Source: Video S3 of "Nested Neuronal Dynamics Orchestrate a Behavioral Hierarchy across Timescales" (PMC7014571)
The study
The authors track posture and image neuronal activity in C. elegans to ask how movements on different timescales are coordinated. They classify forward-crawling head bends as "propagated-bends" (travelling along the body to the tail) or "head-casts" (ending before mid-body).

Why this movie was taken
To examine head bending under a natural sensory stimulus. A young adult hermaphrodite (lite-1 background, which reduces light responses) crawls on agar without food under red light, filmed at 10 frames per second. Oxygen is switched from 21% to 4% at about 17 s (dashed line). No fluorescent marker is used. Top: the worm, scale bar 0.4 mm. Bottom: kymogram of 24 body bend angles, head (1) to tail (24), against time (0 to about 45 s); red and blue are bends of opposite sign (colour scale -0.4 to 0.4 rad; dorsal and ventral are not distinguished in this type of recording). The solid vertical line appears to mark current time. Arrowheads are labelled "Head-cast pair".

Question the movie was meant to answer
Does the worm's pattern of body and head bending change when oxygen is lowered, and if so, how?

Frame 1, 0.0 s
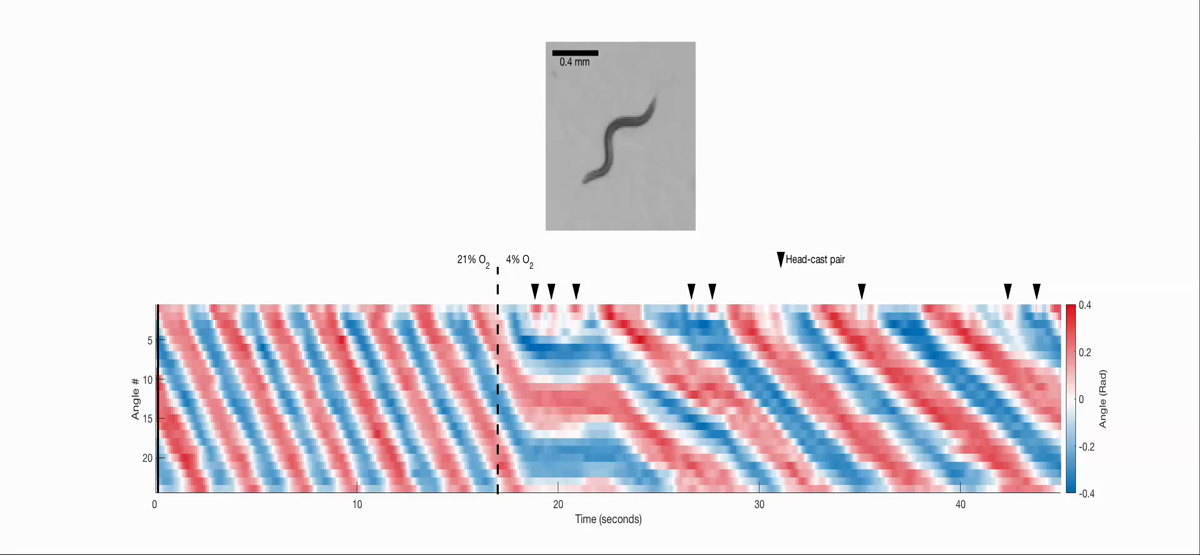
A crawling *C. elegans* moves by bending in one plane. Longitudinal body-wall muscles on its dorsal and ventral sides contract in alternation, and pressurised fluid and elastic cuticle turn those contractions into bends. Earlier work shows that B-type cholinergic motor neurons drive forward bends while GABAergic D-type neurons relax the opposite muscle. B-type neurons sense the bend ahead and help pass it backward [PMC5780042], pushing the worm forward against the agar. The head has extra motor neurons, including SMD and RMD, so it can also bend independently to explore.

The oxygen drop will test whether a sensory cue changes how head and body bending are coordinated. In other studies, URX, AQR and PQR neurons respond to oxygen rises and BAG neurons to falls [PMC3650002]; none is imaged here.

The worm is now at 21% oxygen, its body holding alternating bends in an S-shaped crawling posture. The blunter, paler-tipped end is probably the head and the finely tapered end the tail. One still cannot show movement, but the kymogram, already drawn in full, shows regular bends running from head to tail about every 2.5 s before the switch, with no head-casts marked. This is sustained forward crawling, the baseline for the later response.

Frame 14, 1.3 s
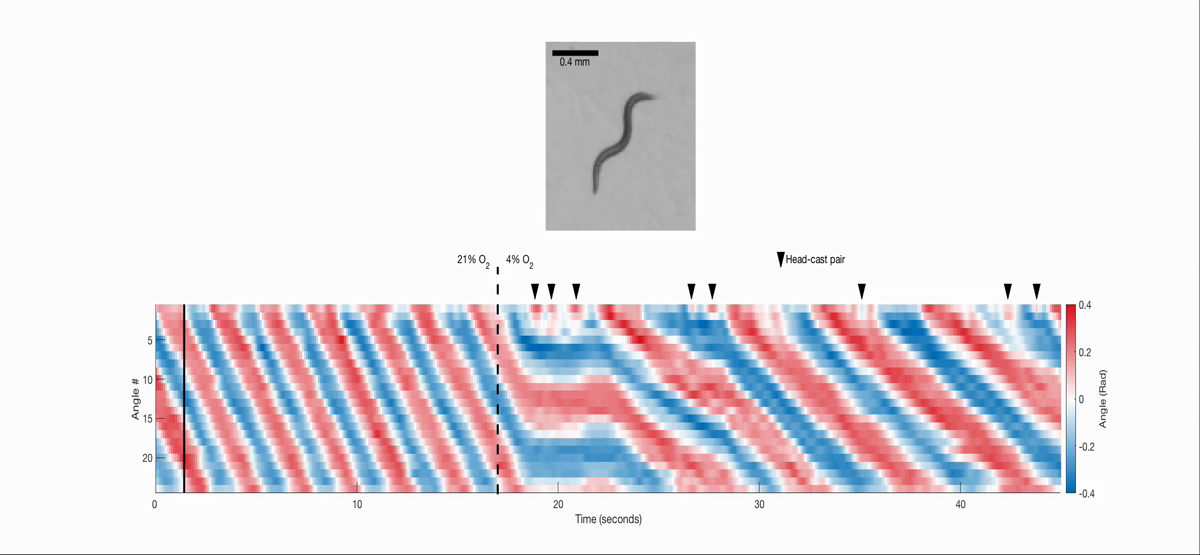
The worm is crawling forward by passing each bend toward the tail, and this settles its orientation: the blunter, paler-tipped end is the head. Over 1.3 s, about half a bending cycle, the bends along the trunk move toward the tapered end. The head swings from one side toward the other, and the tail turns as an older bend reaches it. The kymogram agrees, with bends of both signs shifting about seven angle positions tailward. At this rate a bend takes about 4 s to cross the body, so roughly 1.7 cycles fit along it at once.

The head swing is therefore the start of a propagated-bend, not a head-cast. Head and trunk muscles are working as one wave, probably because B-type motor neurons in each segment sense the bend ahead and contract the same side slightly later. Other work supports such coupling [PMC5780042], though this recording shows only posture. Oxygen is still 21%, so this is undisturbed baseline crawling.

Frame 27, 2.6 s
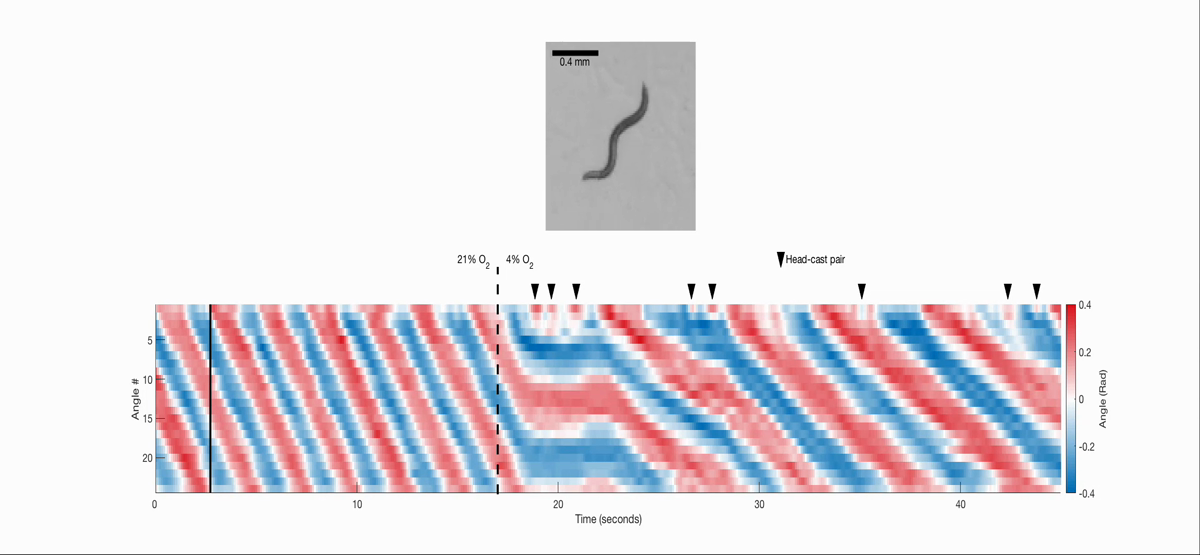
The worm has completed roughly another half-cycle of forward crawling, leaving its posture close to the mirror image of the previous one. The blunt head began turning to the opposite side at about 1.5 s, starting a new bend that is a clear hook by 2.6 s. Meanwhile the existing bends moved tailward, and the oldest left through the tapered tail, which straightened out of its hook. The kymogram's alternating bends match this sequence, and it shows the new head bend continuing to the tail, so this is another propagated-bend.

Each muscle side probably shortens as the bend arrives and relaxes as it passes, while the head circuit reverses its drive about every 1.25 s. In other work, head neurons including SMD and RMD contribute to this alternation; SMDD calcium rises with dorsal head bends and SMDV calcium with ventral ones [PMC6010301].

About three alternating bends lie along the body at once, as expected for a wave of roughly 1.7 cycles. The rhythm remains steady under 21% oxygen.

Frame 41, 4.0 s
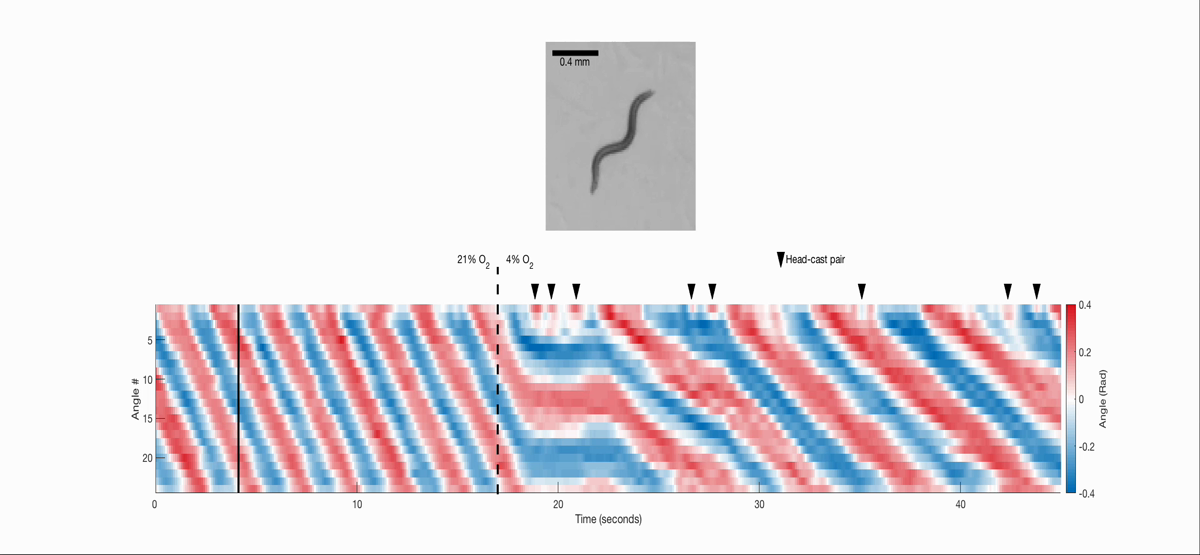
The worm has made another half-cycle of forward crawling, with the head starting a bend opposite to the one it made last time. From about 2.8 to 3.5 s the head curls out of its sideways hook, and the bend it had been holding passes into the anterior trunk. By 4.0 s the head tip has begun to ease back, and the kymogram shows the next opposite bend starting at the front almost immediately. The bend just begun can be followed all the way to the tail with little loss of strength, so it is another propagated-bend.

That persistence suggests each body region actively renews the bend, rather than being passively bent by the head. Stretch feedback between B-type motor neurons could do this, as could local rhythm generators along the nerve cord; posture alone cannot separate them.

The worm stays central probably because the view follows it. Oxygen is still 21%, and the pattern is unchanged.

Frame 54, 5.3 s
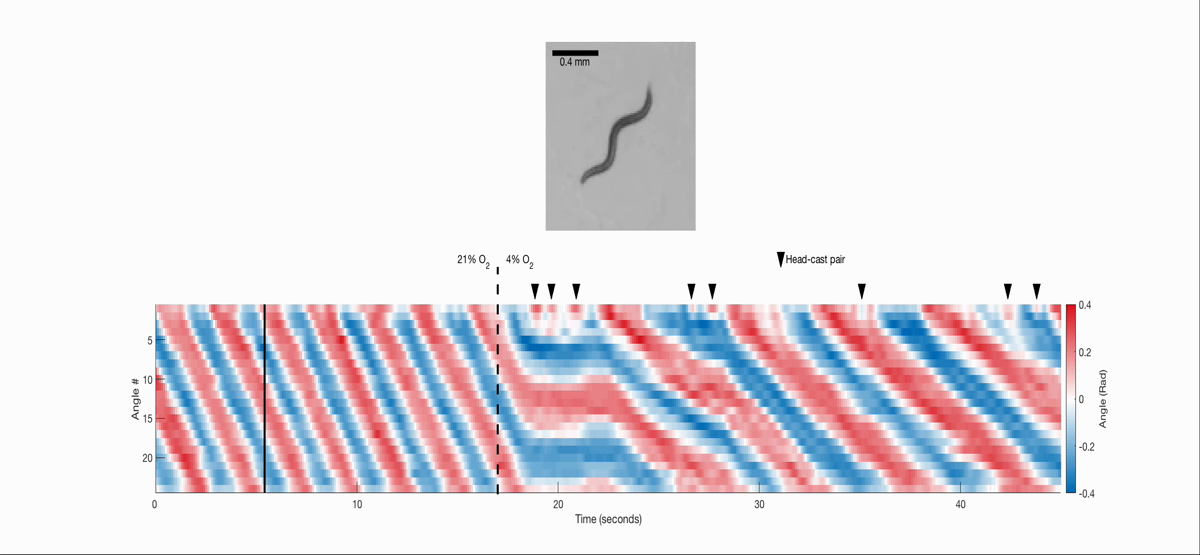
The worm adds one more half-cycle of forward crawling, and the head again sets the direction the body will follow. The blunt head points roughly ahead until about 4.4 s, hooks sideways by 4.6 to 4.9 s, then begins to ease out by 5.3 s. Meanwhile the older bends move backward through the trunk, and the tapered tail swings to a new angle as the wave reaches it. The kymogram shows this head bend reaching the tail about 4 s later, so it is a propagated-bend.

On agar, the body of a crawling worm is known to follow the groove made by its head, because sideways slip is small. A propagated-bend therefore probably both steers and pushes, whereas a head-cast could probe to one side without committing the trunk. The oscillation remains steady at 21% oxygen, with no sign of the head decoupling from the body.

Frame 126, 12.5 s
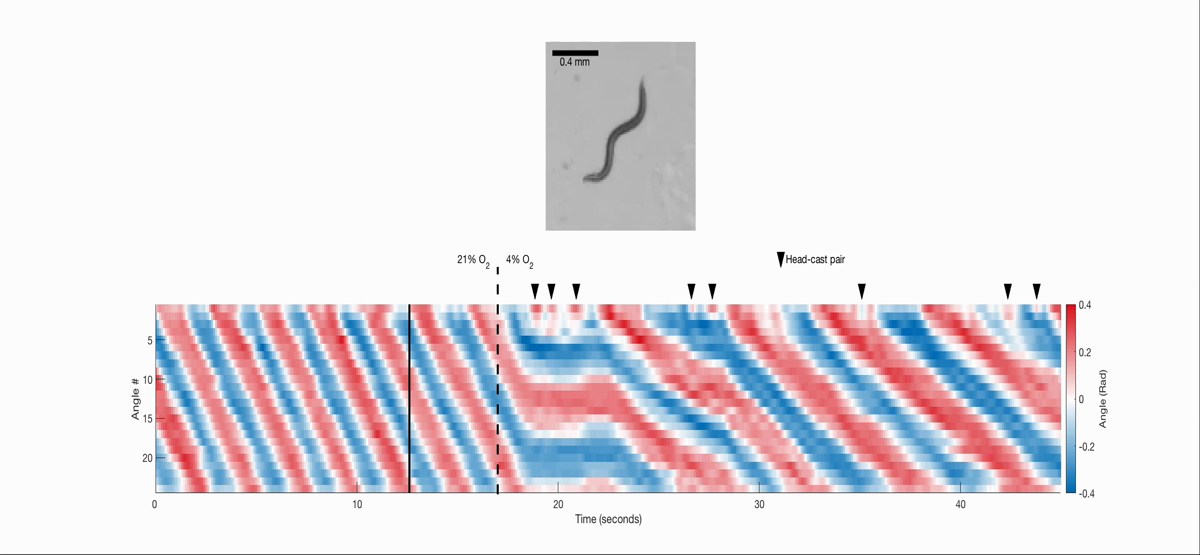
The worm sustains forward crawling through about three more full cycles, so a single coordinated rhythm still links head and trunk. Its posture keeps passing through the same S-shapes, and the kymogram bands run unbroken to the tail in about 4 s. Fresh patches of agar keep entering the view around the worm, which advances steadily at about 0.21 mm/s, confirming that these bends produce real forward travel while the view follows it.

The rhythm is not perfectly rigid: successive bends of the same sign lie slightly farther apart late in this interval, about 2.6 s against 2.5 s. Around 10.5 to 12 s the foremost one or two angles also look weak or irregular, while the bends just behind them continue to the tail. Head muscles, which have extra motor neurons, may be adding small movements to the main wave, although angles at the tip are also the hardest to measure. No head-cast is marked here. Because oxygen is still 21%, this modest variation belongs to the baseline.

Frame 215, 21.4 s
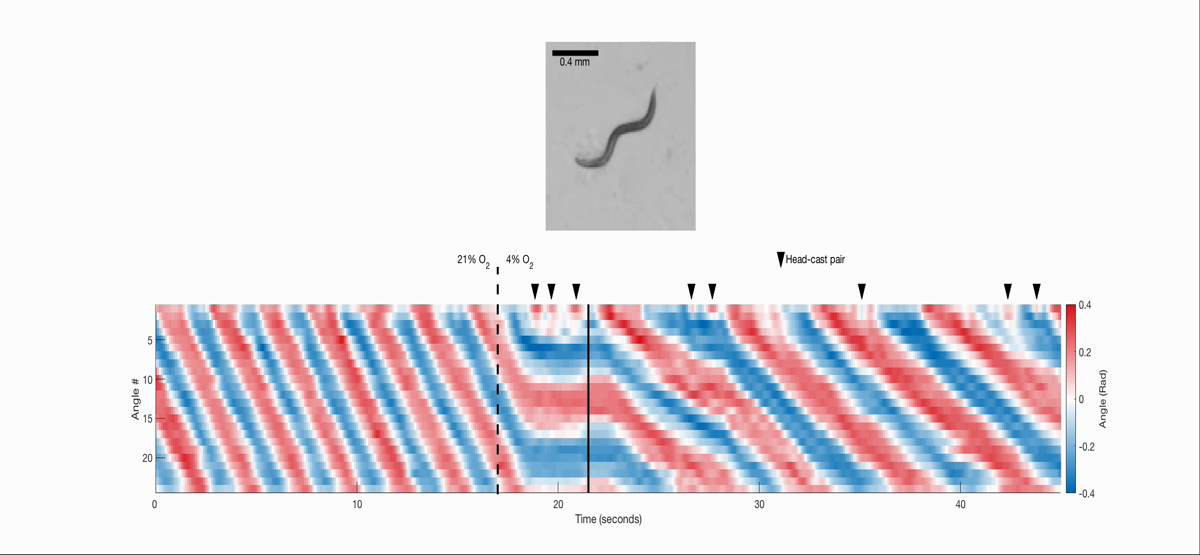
About a second and a half after the oxygen switch, the worm stops its body wave while its head keeps moving. Regular crawling continues to the switch near 17 s, although its cycle has already lengthened a little, to about 2.75 s. The last wave runs on for about another second, then collapses, and by about 18.7 s the trunk holds a nearly fixed S-shape with almost no travel. Three head-cast pairs follow near 18.9, 19.7 and 20.9 s, confined to roughly the first four angles and recurring about every 1 s, much faster than the crawling cycle. Around 21 s the held bends shift headward by about one angle and the worm slips back some 0.02 mm, a hint of backward movement too small to call a reversal.

Head and trunk can thus be uncoupled: head bends no longer recruit the segments behind them. The speed of the response, with the head still active, suggests sensory signalling rather than energy failure. In other work, worms off food slow when oxygen falls from 21 to 10%, a response attributed to BAG neurons [PMC3650002]. Reduced forward drive to B-type neurons probably halts the trunk, while head circuits such as SMD and RMD keep probing. Muscle tone or the agar groove could hold the bends. A single trial, with slight slowing already under way, cannot exclude a spontaneous pause.

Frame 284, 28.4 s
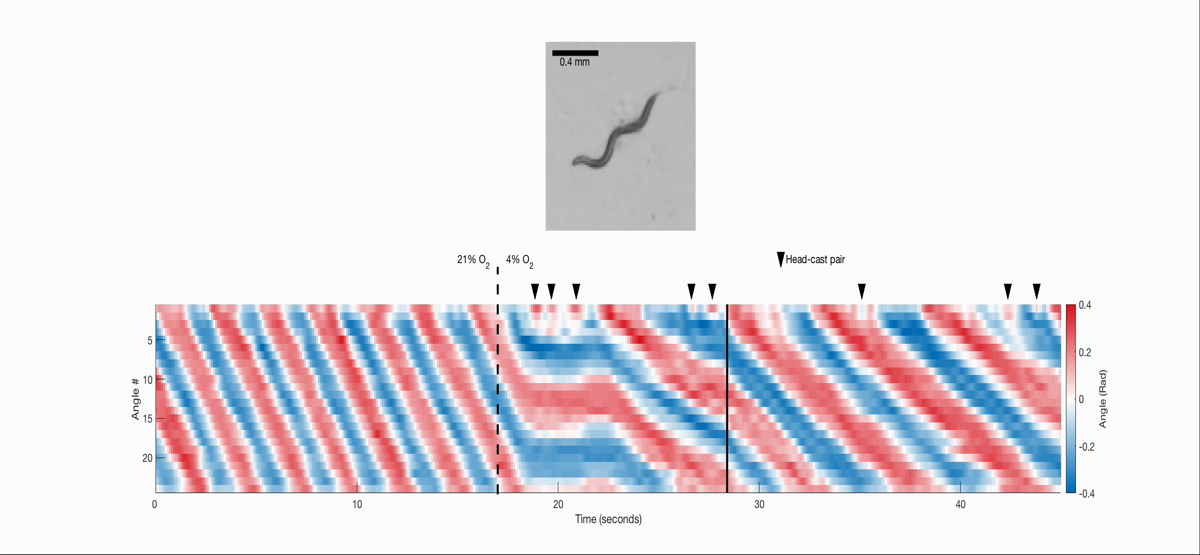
The worm, still in 4% oxygen, has resumed forward crawling, but much more slowly, and head-casts are now embedded in the slow crawl. A new head bend starts at about 21.8 s while the trunk is still nearly fixed; from about 22.3 s every bend moves tailward again, and marks on the agar slip slowly back past the body at about 0.07 mm/s, a third of the earlier speed. That bend takes about 9 to 10 s to reach the tail, and the next of the same sign starts about 6 s later, against about 4 s and 2.5 s before the switch.

Head-cast pairs near 26.6 and 27.6 s involve only the first two or so angles: the first merely straightens the tip, and the second reverses it. The bend just behind them is held, and the trunk wave slows to about half its rate around the second. Head-casts therefore do not require a full stop, and their spacing of about 1 s matches the pause. Probably a fast head oscillation, possibly involving SMD or RMD, rides on a slow bend that sets the body wave. Recovery at constant 4% suggests the halt was a transient sensory reaction, perhaps through BAG, rather than muscle failure.

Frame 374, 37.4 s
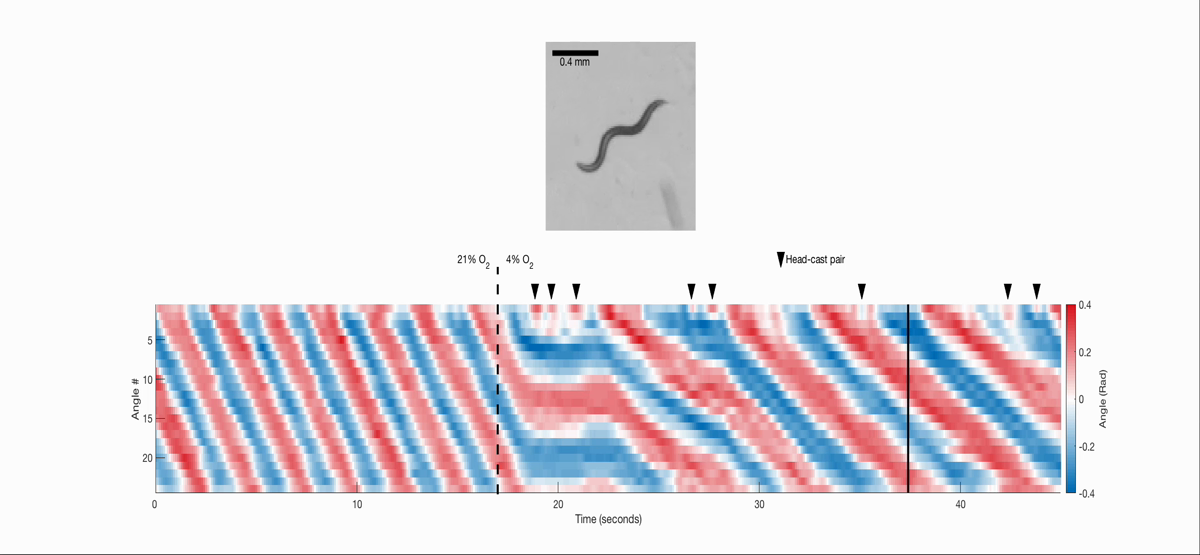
The worm, still in 4% oxygen, has regained a continuous forward wave, but at about half its earlier tempo. Bends of the same sign now start about 5 s apart and take roughly 8 to 9 s to reach the tail, a little quicker than just after the halt, and the worm advances at about 0.09 mm/s, well under half its starting speed. Close to two cycles now fit along the body against about 1.7 before, and the bends are about 15% deeper, so the timing has changed far more than the body shape. The drive to the trunk motor circuit has probably fallen while the coupling between neighbouring segments is intact.

Only one head-cast pair interrupts this crawl, near 35.1 s, briefly unbending the first two or three angles while the trunk wave slows but does not stop. It rides on a head bend opposite in sign to the one held at 26.6 and 27.6 s, so head-casts are not tied to one side. Fewer of them as crawling recovers would fit casts depending on slow movement, but one worm cannot separate that from fading oxygen sensing.

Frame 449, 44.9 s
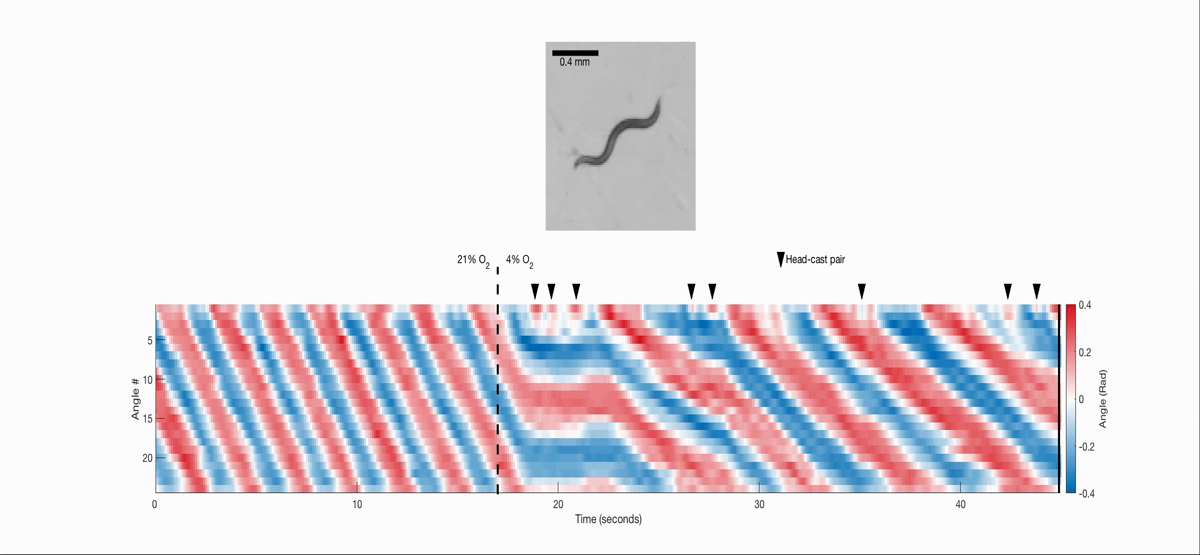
The worm, still in 4% oxygen, keeps up its slow forward wave while its head casts again. Bends already in the trunk travel on toward the tail without a halt, and new agar marks enter ahead of the head. Meanwhile the next head bend builds weakly from about 41 s. The head-cast pair near 42.4 s briefly reverses the tip, the head then hooks strongly from about 43.1 s, and the pair near 43.8 s only partly straightens that hook at the tip. This head phase lasts nearly 4 s, so the fast casts seem nested in a slow bend that they do not reset, probably through head circuits such as SMD and RMD.

The casts' return weakens my suggestion that they were fading as crawling recovered; they persist irregularly with slow movement. By 44.9 s the head tip has swung back, but the recording ends too early to classify that bend. In this worm, lowered oxygen was followed by a pause, then lasting slow crawling with intermittent head-casts; causation would need repeated trials and unswitched controls.

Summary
A crawling *C. elegans* bends its body by alternating muscle contraction on its two sides. In other work, head circuits start bends and B-type motor neurons, helped by stretch sensing, relay them tailward [PMC5780042]. From 0 to 17 s at 21% oxygen, this worm crawls forward at about 0.2 mm/s: a bend of each sign starts about every 2.5 s, lengthening slightly to 2.75 s before the switch, and reaches the tail in about 4 s. About a second after the switch to 4% oxygen, the wave collapses, and from about 18.7 to 22.3 s the trunk holds a nearly fixed S-shape, with a backward slip of about 0.02 mm, while the head casts alone near 18.9, 19.7 and 20.9 s. Forward crawling then resumes at 0.07 to 0.09 mm/s, first taking 9 to 10 s per crossing and later 8 to 9 s, with bends starting about every 5 to 6 s. Head-cast pairs recur near 26.6, 27.6, 35.1, 42.4 and 43.8 s, while the slow head bends still travel to the tail. Probably drive to the trunk falls while head circuits stay active; no neurons were imaged.

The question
Yes, the pattern changes. Before the switch, the kymogram shows only propagated-bends and no marked head-casts (0.0, 2.6 and 12.5 s). Afterward the trunk wave stops for about 3.5 s, then returns at about half tempo, and eight head-cast pairs appear, confined to roughly the first four angles. They occur during the halt (21.4 s) and within slow crawling (28.4, 37.4 and 44.9 s). Close pairs are about 0.8 to 1.4 s apart, so fast head bending coexists with slow body bending. The movie shows the change clearly but answers its cause only partly: with one worm, slight slowing before the switch and no unswitched control, a spontaneous slowdown cannot be excluded. Slowing after an oxygen fall is, however, expected from other work, which attributes it to BAG neurons [PMC3650002]. A companion recording from the same study, with no oxygen switch marked, also shows head-cast pairs where the body wave slows, so casts probably accompany slow movement in general rather than low oxygen itself.

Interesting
1. The trunk keeps strong bends throughout the halt instead of straightening. Motor neurons may hold muscle tone, or muscle stiffness and the agar groove may preserve the shape. The small headward shift of the bends near 21 s hints that the trunk is not simply frozen, though passive slip is possible. The hold is certain, its cause is not; calcium imaging of trunk muscle, or silencing motor neurons during a pause, would separate these.

2. Tempo halves while the number of cycles on the body rises only slightly, from about 1.7 to nearly 2. Timing between segments therefore stretches with the cycle; a fixed relay delay would have left fewer than one cycle on the body. I am fairly confident of the pattern. Measuring phase lag over many speeds, and in worms with weakened stretch sensing or gap junctions, would test how it is maintained.

3. Head-casts may favour one side: three of the four episodes (halt, 26.6 to 27.6 s and 42.4 to 43.8 s) interrupt bends of the same sign, and 35.1 s the opposite. This could reflect dorsal-ventral asymmetry in head circuits or chance. My confidence is low; scoring casts in many worms with known ventral side, with and without SMD or RMD, would test it.

